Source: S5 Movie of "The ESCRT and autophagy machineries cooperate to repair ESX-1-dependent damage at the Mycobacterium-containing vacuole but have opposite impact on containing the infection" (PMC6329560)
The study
The authors use the social amoeba Dictyostelium discoideum to study how host cells respond to membrane damage, caused either by chemicals or by Mycobacterium marinum infection, looking at the ESCRT and autophagy machineries.

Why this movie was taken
It is part of the sterile damage experiments; no bacteria are present. Live cells are treated with LLOMe, a lysosome-disrupting agent (5–6.25 mM in the methods), added after imaging has started. Four panels, left to right, show separate cells expressing GFP-Tsg101 (ESCRT-I component), GFP-Vps32 (ESCRT-III component), Vps4-GFP (AAA-ATPase working with ESCRT) and GFP-Atg8 (autophagy marker), all in green. Red is fluorescent dextran, taken up for at least 3 h beforehand to label the lumen of endosomal compartments, including lysosomes. Spinning disc confocal; whether frames are projections is not stated for the movie. The printed clock (h:min:s) runs from -00:02:30 to 00:20:00, about 30 s per distinct frame; zero is presumably LLOMe addition. Scale bar 10 µm.

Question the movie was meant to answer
Does the distribution of each GFP-tagged protein change after LLOMe, and if so when, in what form, and where relative to the dextran-labelled compartments?

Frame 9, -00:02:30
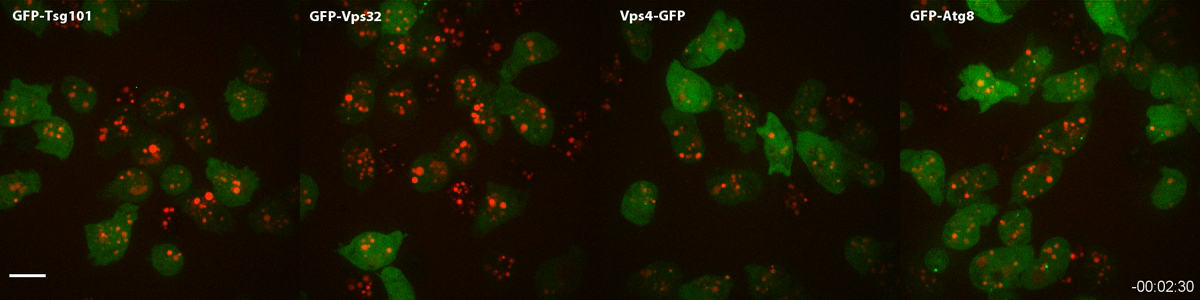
These Dictyostelium amoebae feed by gulping fluid into macropinosomes, which acidify into lysosomes and later become postlysosomes before their contents are expelled. After at least 3 h of feeding, dextran can fill this whole route, so the many labelled vesicles in each cell are a mixed endosomal population with, as yet, intact membranes that keep the dextran inside. LLOMe will challenge that barrier: in mammalian cells, lysosomal cathepsin C converts it into membrane-disrupting polymers.

Two candidate responses are being watched. ESCRT normally buds and cuts membrane away from the cytosol: Tsg101 (ESCRT-I) helps recruit the machinery, Vps32 polymerises as ESCRT-III, and Vps4 remodels and recycles those polymers. Autophagy instead attaches Atg8 to lipid on forming autophagosomes or on damaged compartments.

Before LLOMe, the cells are at rest in this respect. Tsg101, Vps32 and Vps4 are largely diffuse in the cytosol, with no obvious coats around dextran vesicles; any small endosomal pool is probably hidden by the soluble protein. A few bright Vps32 spots near that panel's upper edge show that isolated spots exist before treatment. Atg8 is also mostly diffuse, but a few cells carry one or two small, bright dots separate from dextran, probably basal autophagosomes. Expression varies widely, and some cells show almost only dextran, so each cell must be compared with itself.

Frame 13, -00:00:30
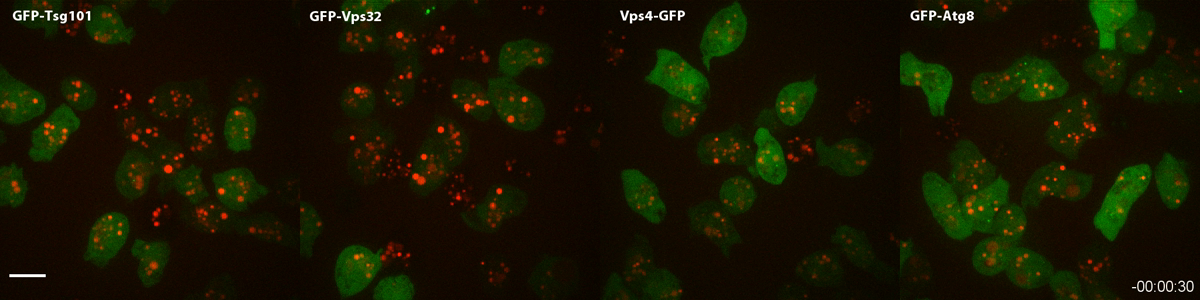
The system is still in its undamaged state, with the amoebae crawling while their endosomal route keeps working. Cells extend and retract pseudopods, elongate and slide past neighbours within 30 s, yet dextran stays in discrete vesicles that reshuffle inside them, with no sign of loss into the cytosol. Some cells also hold a larger, dimmer dextran compartment, perhaps a postlysosome or a macropinosome with diluted content.

Tsg101 and Vps4 remain mostly diffuse, with no rings or spots gathering on dextran vesicles, so vigorous movement and vesicle traffic alone do not visibly recruit them. Vps32 is likewise diffuse in nearly all cells; the few bright spots near the panel's upper edge persist, so isolated spots cannot count as a response.

Atg8 dots appear and vanish between frames, mostly apart from dextran. Basal autophagosome turnover or movement through focus could explain this, and it sets the background any LLOMe response must exceed.

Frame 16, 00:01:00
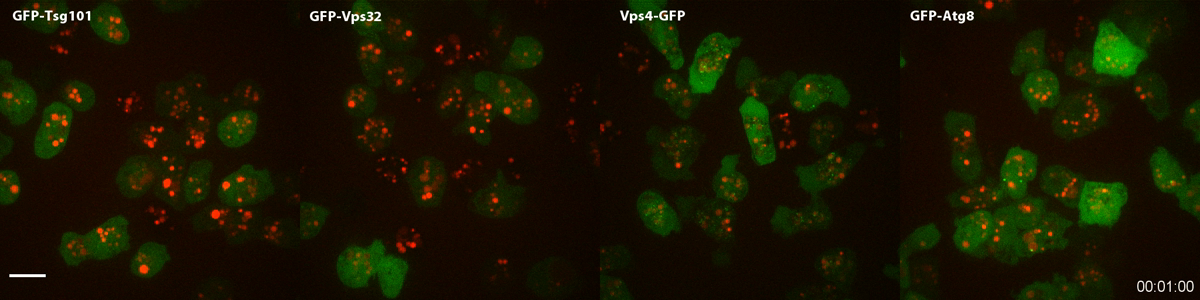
The first sign of a damage response is in Vps4. By one minute, several cells have gone from fairly even cytosolic Vps4 to a granular pattern of many small spots, some beside or overlapping dextran vesicles and others apparently separate. The change is faint at 30 s and clearer in the next frame, and it appears in several cells at once, so chance movement through focus is unlikely to explain it. Because Vps4 binds assembled ESCRT-III, the spots probably mark polymers forming where LLOMe has begun to perturb endosomal membranes.

Vps32 and Tsg101 remain mostly diffuse, without a comparable change. This need not mean that Vps4 arrives first: these are separate cells, and drug arrival, expression and tag incorporation may differ. Dextran stays in discrete vesicles, so any early lesions are too small or too brief to release it visibly. Atg8 still shows only scattered dots, no more than its pretreatment background, and no rings around dextran.

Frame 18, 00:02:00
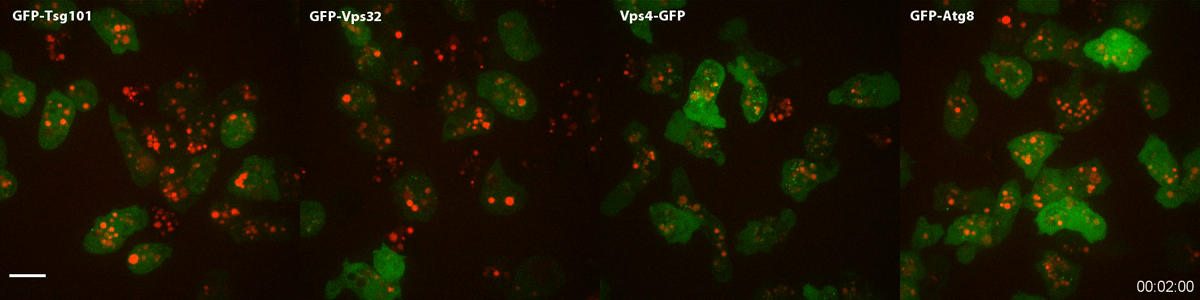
The ESCRT-III polymer itself is now responding. Vps32 is still smooth at one minute, a few spots appear at 1:30 in cells near the upper edge, and by two minutes discrete spots stand out in at least four previously smooth cells, including the large cell among them and one at the left edge. The change in several cells at once, well above the isolated pretreatment spots, makes new assembly likely. Many spots are beside dextran vesicles rather than around them, which fits small patches of polymer on endosomal membrane better than complete coats.

Vps4 spots persist and become somewhat denser, among and against dextran vesicles, as expected if Vps4 is acting on such polymers. Vps4 became visible about half a minute before Vps32, but the two proteins are in separate cells, and bright soluble protein or a difference in drug arrival could account for so short a lag.

Tsg101 remains mostly diffuse, with only an occasional dot; its recruitment could be weaker, briefer or hidden by the soluble pool. Atg8 shows no response yet: its dots are no more numerous than before LLOMe, and no Atg8 rings surround dextran vesicles.

Dextran stays in discrete vesicles and the amoebae keep crawling, so damage has not caused visible wholesale rupture or stopped motility.

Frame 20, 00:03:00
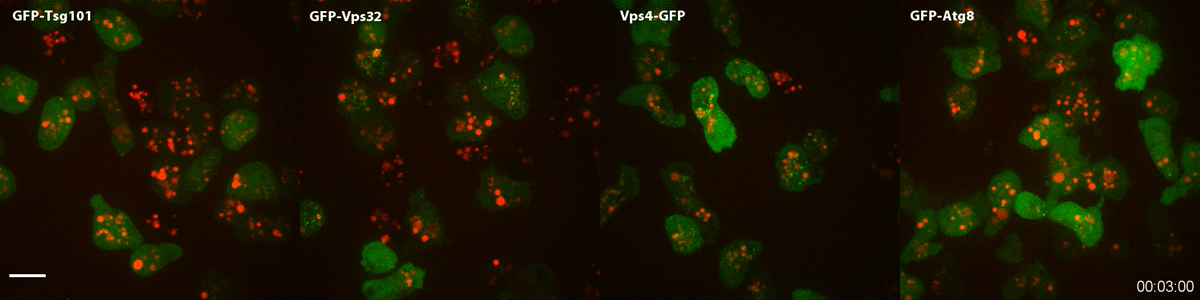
ESCRT-III assembly is accelerating at many separate sites within individual cells. The number of bright Vps32 spots in the panel almost triples between two and three minutes, as the cells that began responding at two minutes, including the large cell and the one at the left edge, fill with small, discrete spots. Some spots abut dextran vesicles, while others have none beside them and may sit on endosomes with little dextran, on other membranes or out of focus. The pattern suggests local polymers on small membrane patches, not whole-vesicle coats. The brightest Vps32 cells stay mostly smooth, perhaps because abundant soluble protein masks the spots or because they respond differently.

Vps4 spots remain among the dextran vesicles and are denser within the cells still in view than at one minute, consistent with more ESCRT-III to remodel; part of this density may come from cells becoming more compact. Tsg101 remains diffuse, so these frames give no support for strong ESCRT-I accumulation. Atg8 shows only its sporadic background dots. Dextran remains in discrete vesicles, so any lesions are still limited, but whether ESCRT is sealing them cannot be judged here.

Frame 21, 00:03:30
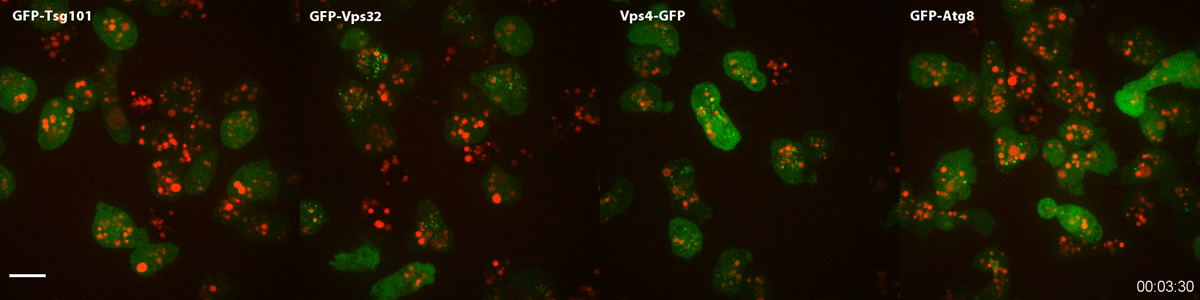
The ESCRT-III response keeps building. In the Vps32 cells near the upper edge and at the left edge, bright spots are about a third more numerous than 30 s ago, packed among and against dextran vesicles, so polymers are probably still being added at damaged patches faster than they are cleared. The brightest Vps32 cells remain smooth. Vps4 spots persist, and Tsg101 is still diffuse.

Atg8 gives a first hint of change. Small Atg8 dots are visible in several cells at once, many beside dextran vesicles, and one cell near the lower edge carries a bright, ring-like Atg8 body against its dextran cluster. These could be new autophagosomes forming near damaged compartments, or early Atg8 patches on the compartments themselves. However, the dextran in this panel also sharpens abruptly and the cells cannot be matched with those 30 s earlier, so a shift in focus may have brought existing structures into view, and the change stays provisional.

Dextran remains in discrete vesicles, so Vps32 and Vps4 assemblies appear without visible wholesale rupture.

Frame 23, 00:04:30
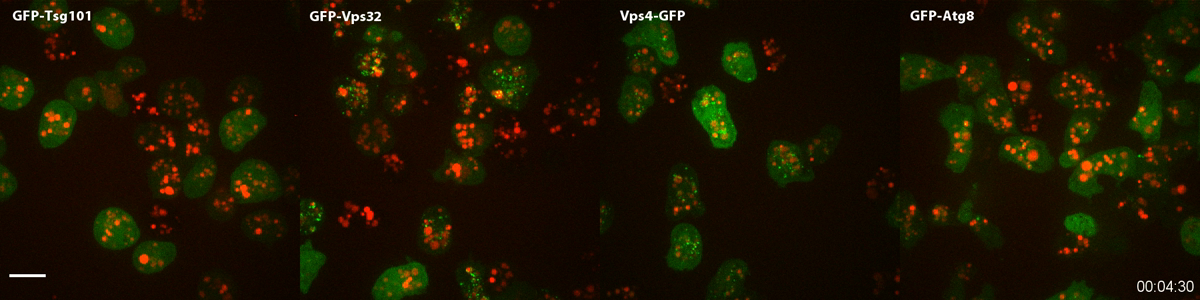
ESCRT-III keeps accumulating, and more of it is now seen on or against dextran-loaded compartments. In the Vps32 cells near the upper edge, spots stand out more and some overlap dextran, including one conspicuous cluster in the large cell there. Polymers are probably growing or multiplying on lysosomal membrane patches, but part of the sharp step in the last 30 s is probably a change in focus, because the dextran vesicles also become abruptly brighter and crisper in that panel. The left-edge cell, responding since two minutes, stays densely spotted, and a spotted cell is now in view at the lower edge, while the brightest cell at the bottom stays smooth. There are still no clear continuous rings.

Vps4 spots persist, and in one rounded cell they stand out better by 4:30, consistent with continued turnover of these polymers. Tsg101 remains diffuse.

The Atg8 hint has not become sustained: one cell carries a large, bright Atg8 body beside dextran at 4:00 that is no longer prominent at 4:30, and elsewhere dots come and go. Dextran still sits in discrete vesicles, so an ESCRT-III response is well under way without obvious rupture or a comparable Atg8 response.

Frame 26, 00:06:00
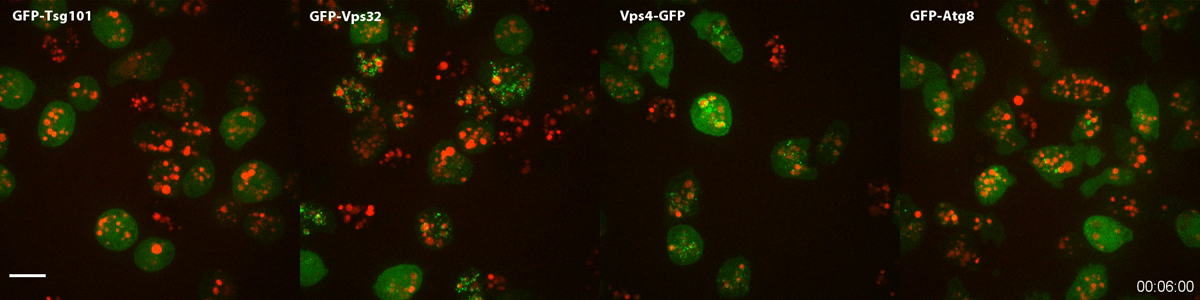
Autophagy now joins the response in some cells. From 5:00, three neighbouring Atg8 cells build structures larger and brighter than the flickering basal dots, and these stay among the dextran vesicles for two or three frames. At 5:30 one resolves into a small ring with a dextran-free centre. It is probably a forming autophagosome, but it could be lipidated Atg8 on a damaged compartment that has lost its dextran. By 6:00 the structures in two of these cells are smaller or fainter, so maturation, disassembly or movement out of focus are all possible. Other Atg8 cells remain diffuse, so the 3:30 hint gains support only in a subset.

ESCRT-III assembly continues alongside. An elongated Vps4 cell near the upper edge, which carried spots at 2:30 and looked smoother around 3:30, gains a bright central cluster from 5:00, so assemblies can fade from view and return within one cell, by turnover or by moving through focus. Vps32 spots persist on and against dextran without a clear further rise. Tsg101 stays diffuse, and most dextran remains enclosed.

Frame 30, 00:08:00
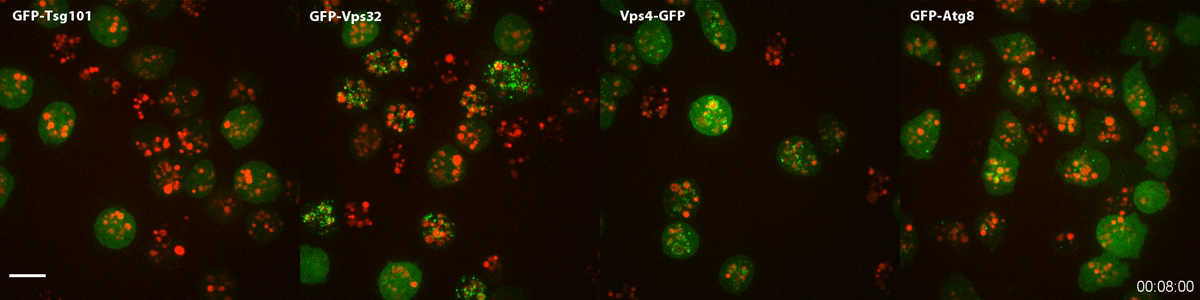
The first cells are now dying, while autophagy is more sustained and ESCRT-III assembly continues to build in the survivors. Between 6:30 and 7:30, two Tsg101 cells lose their cytosolic signal, one of them within 30 s, leaving a faint ghost beside a cluster of dextran vesicles that then stay fixed in place. Sudden loss of soluble protein with arrest of vesicle movement points to plasma membrane rupture; many endosomes nevertheless still hold dextran. The other Tsg101 cells remain diffuse.

In one Atg8 cell followed throughout, larger patches among the dextran vesicles give way to several small dots, some out in the cytosol by 8:00, so Atg8 membranes keep forming or rearranging. Neighbouring cells gain dots too, and another briefly carries a bright, ring-like structure beside dextran at 7:30 that is much fainter 30 s later. These are probably short-lived autophagosomes or Atg8 patches on damaged compartments; movement through focus could shorten their apparent life. The brightest Atg8 cells remain mostly smooth.

Vps32 spots become brighter and denser against dextran vesicles in the established responders, most clearly by 8:00, suggesting polymer still accumulates faster than it is cleared. A Vps4 cell that was elongated at 6:00 rounds up and fills with spots, and a lower cell shows spots partly encircling a compartment, perhaps several patches on one membrane.

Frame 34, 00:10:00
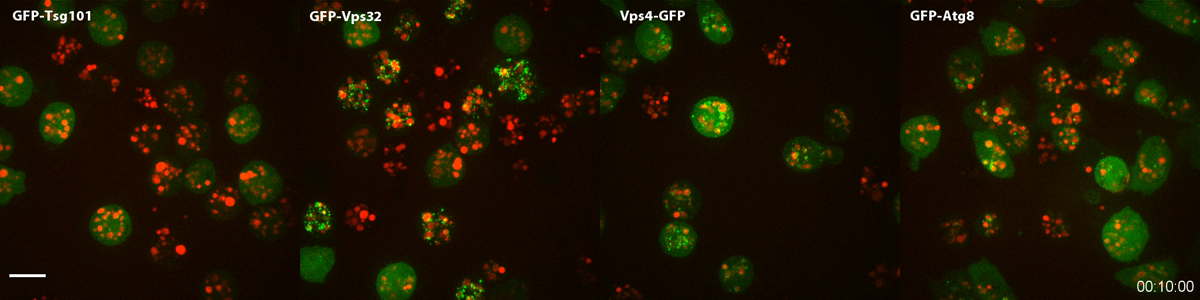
Autophagy and ESCRT-III are both still engaged at ten minutes, and neither response has resolved. In the brightest responding Atg8 cell, patches overlap or border dextran vesicles throughout, and at 8:30 a small ring with a dextran-free centre appears beside them, then is no longer distinct 30 s later. A neighbouring cell gains larger Atg8 bodies at 9:00 and 9:30, some apparently also containing dextran. These could be damaged compartments bearing lipidated Atg8, or autophagosomes that have enclosed or fused with endosomes; close apposition could look the same. Elsewhere dots remain brief. One dotted cell rounds, shrinks from view and is nearly gone by 10:00, probably leaving focus, so its lost dots say nothing about clearance.

Vps32 spots stay dense among dextran vesicles in the established responders, so polymer formation and removal may be approaching balance. Vps4 spots fluctuate, and the partly encircling arrangement at 8:00 did not persist, arguing against a stable coat. Tsg101 remains diffuse, and most dextran stays enclosed.

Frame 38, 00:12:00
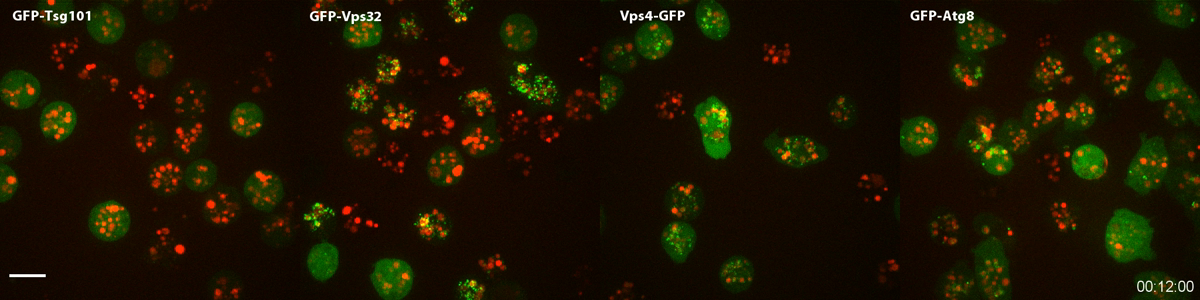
Autophagy is spreading to more cells while ESCRT-III stays engaged. The Atg8 cell that led the response keeps bright patches against its dextran vesicles as it rounds up. Its neighbour carries small Atg8 rings with dextran-free centres in several frames, including 11:30 and 12:00. Individual rings cannot be tracked, but their recurrence makes repeated formation, or longer-lived structures, more likely than a single brief event. They are probably autophagosomes, though emptied damaged compartments remain possible. Other cells gain Atg8 dots or clusters beside dextran at different times between 11:00 and 12:00, so autophagy is engaging asynchronously; the brightest round cell stays mostly smooth.

Vps32 spots remain dense among dextran vesicles, even as the large responder elongates, showing neither clearance nor a clear rise. Vps4 spots stay distinct in an elongated cell, while the bright rounded cell pushes out a broad, smooth lobe, leaving its dextran and spots mainly in the other half. Cells can therefore regain polarity before ESCRT assemblies resolve.

Not all cells survive: a weakly expressing Tsg101 cell loses its remaining cytosolic signal between 10:30 and 11:00, leaving dextran vesicles that spread slightly and then barely move, as after the earlier ruptures. In intact cells Tsg101 remains diffuse, and dextran is still mostly enclosed.

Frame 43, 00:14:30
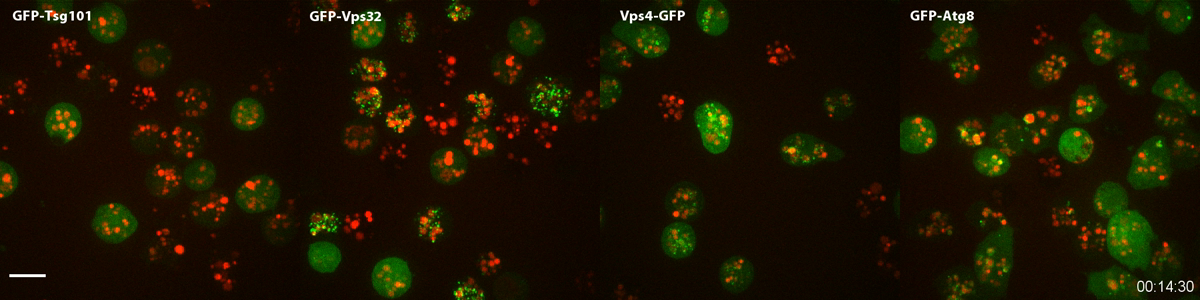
Autophagy now reaches a compartment that still holds dextran. In one previously weak Atg8 cell, Atg8 gathers beside a large dextran vesicle at 12:00, and from 13:00 it forms a bright, uneven shell that stays with the moving vesicle through 14:30. Travelling together for several frames makes chance overlap unlikely; Atg8 lipidated onto the damaged endosome, or an autophagosome wrapping it, could both produce this. A neighbouring cell repeatedly carries a compact Atg8 body against its dextran cluster, ring-like at 14:30. The cell that carried small rings at 12:00 now has patches largely overlapping dextran, so its Atg8 structures may be meeting endosomes. The bright round cell stays mostly smooth.

ESCRT-III remains engaged: Vps32 spots stay dense as the large responder rounds up. The bright Vps4 cell loses its smooth lobe and spots spread through its rounded body, so its polarity was temporary. The elongated Vps4 cell keeps its spots as strongly as before, so there is no sign of clearance.

Two more Tsg101 cells, one bright at the left edge and one dim near the lower edge, lose their cytosolic signal between 13:00 and 13:30, leaving clusters of dextran vesicles, so death is continuing one cell at a time. In intact cells Tsg101 remains diffuse.

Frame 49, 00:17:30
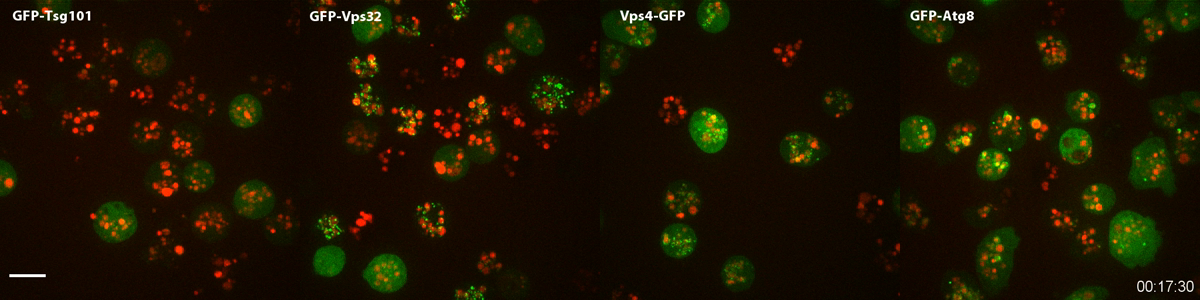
LLOMe-treated cells keep dying one at a time, while ESCRT-III and autophagy stay engaged in the others. A bright Tsg101 cell loses its whole cytosolic signal between 14:30 and 15:00, leaving a faint ghost with its dextran vesicles displaced to one side; a second bright cell follows by 15:30 and a dim one by 17:30. The dextran left by these cells soon stops rearranging, whereas vesicles in intact cells keep moving, so plasma membrane rupture is likely. Cytosolic protein escapes at once, yet many endosomes still hold dextran, so the cell surface can fail before the endosomes empty. In intact cells Tsg101 shows only faint, brief specks.

Surviving cells are mostly rounder, including the formerly elongated Vps4 cell, which keeps its spots. Vps32 spots still stud the responders, with no sign of general clearance. On the large dextran vesicle that acquired an Atg8 shell, the shell persists and by 17:00 to 17:30 looks like a nearly complete ring, so this association is stable over minutes, unlike the brief dots. Atg8 patches also remain on or beside dextran in the leading cells. The bright round Atg8 cell now shows large, cytosol-excluding vacuoles, probably swollen endosomes or contractile vacuole, without an Atg8 coat.

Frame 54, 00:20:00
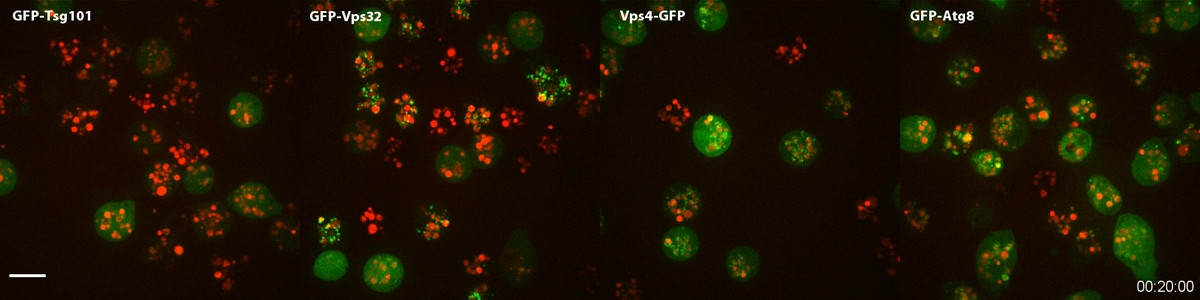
Twenty minutes after LLOMe, ESCRT-III and autophagy are still engaged. Vps32 cells stay densely spotted while their dextran vesicles reshuffle every 30 s, so either polymers persist or new ones replace them; continuing damage could drive this. In the large responder, Vps32 and dextran overlap in a bright cluster from about 18:30, but other spots remain separate. In a rounded Vps4 cell, Vps4 gathers around one dextran vesicle from about 18:30 and forms a ring by 19:30 to 20:00, so a whole compartment can eventually be encircled. The bright Vps4 cell and its neighbours keep their spots, so there is no clear local clearance.

The Atg8 shell around the large dextran vesicle is still present at 20:00, and patches persist on or beside dextran in the leading cells. The vacuolated Atg8 cell keeps several large, cytosol-excluding spaces to the end, so this swelling has not resolved.

Another dim Tsg101 cell loses its cytosolic signal between 18:00 and 18:30. Tsg101 otherwise remains diffuse; weak recruitment cannot be excluded. Dextran clusters without GFP are of two kinds: those left by ruptured cells stay fixed, while several in the Vps32 panel keep rearranging and are probably live weak expressers. Most dextran remains enclosed, but this does not show that the membranes have been repaired.

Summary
Dictyostelium stores ingested dextran in endosomes and lysosomes, whose membranes LLOMe is expected to injure. Before treatment, the amoebae crawled with mostly diffuse Tsg101, Vps32, Vps4 and Atg8, plus occasional Vps32 and Atg8 dots. Vps4 became granular by about 1:00. Vps32 spots appeared at 1:30, were clear in several cells by 2:00, multiplied about fourfold by 4:00 and reached a plateau near 8:00 to 10:00. They lay on, against or apart from dextran vesicles, as expected if ESCRT-III polymerises at many small membrane patches while Vps4 remodels it; late on, Vps4 also ringed one dextran vesicle. Atg8 followed more unevenly: a doubtful hint at 3:30, larger bodies and a small ring from 5:00 to 5:30, then dots, rings and patches in more cells, and a shell on one dextran vesicle from 13:00 to the end. Many cells rounded up, and nine Tsg101 cells lost their cytosolic signal one by one between about 7:00 and 18:30, probably by rupture. At 20:00, Vps32 and Vps4 spots and Atg8 patches remained, and most dextran stayed enclosed. Persistence could mean stable assemblies or repeated damage; repair itself was not measured.

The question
Largely. Vps32 and Vps4 clearly redistribute: Vps4 into spots by 1:00, Vps32 into spots by 1:30 to 2:00, many among or against dextran vesicles (compare -2:30 and 1:00 with 3:00, 12:00 and 20:00). Atg8 changes later, convincingly from 5:00 to 6:00, in a subset of cells, as dots, small rings and dextran-associated patches (7:30, 12:00, 14:30), including a lasting shell on one dextran vesicle (13:00 to 20:00). Tsg101 shows no convincing change, though weak or brief recruitment may be hidden. The exact order of Vps4 and Vps32 is uncertain because the proteins are in separate cells with different expression. Most overlap cannot separate membrane binding from close apposition, and no vehicle-treated cells are shown. The spots alone do not prove perforation, since hypertonic shock also moves Vps32 onto Dictyostelium endolysosomes (PMC10181826). In the same paper's companion movie, however, a pH indicator inside dextran compartments of wild-type cells brightens by about 2:00 after LLOMe, as expected if their acidity is lost about when ESCRT responds here.

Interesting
1. The brightest Vps32 cells stay smooth while dimmer neighbours become densely spotted. Excess tagged protein could mask spots or impair polymerisation. The pattern is clear, the cause uncertain. Tagging endogenous Vps32 or titrating expression, with endogenous Vps32 stained in the bright cells, would test it.

2. Many crawling amoebae become round and less motile between 2:00 and 6:00, and nine Tsg101 cells later lose their cytosol, each within about 30 to 60 s, while much of their dextran stays in vesicles. Leaked ions or lysosomal contents, or LLOMe acting on the plasma membrane, could weaken the cortex and cell surface; imaging stress is also possible. No comparable losses were evident among the GFP-marked Vps32 and Vps4 cells, which could reflect the Tsg101 construct or dose. Vehicle controls with a dye that enters ruptured cells, and calcium and actin reporters, would help.

3. Most dextran stays enclosed while ESCRT and Atg8 respond. Lesions may be too small or short-lived to pass dextran, as LLOMe is described as making endolysosomes permeable to protons and molecules below 10 kDa (PMC10181826), though slow leakage could be missed. I am moderately confident of retention. Loading small and large dextrans with a pH sensor, in wild-type and ESCRT- or autophagy-deficient cells, would test lesion size and resealing.

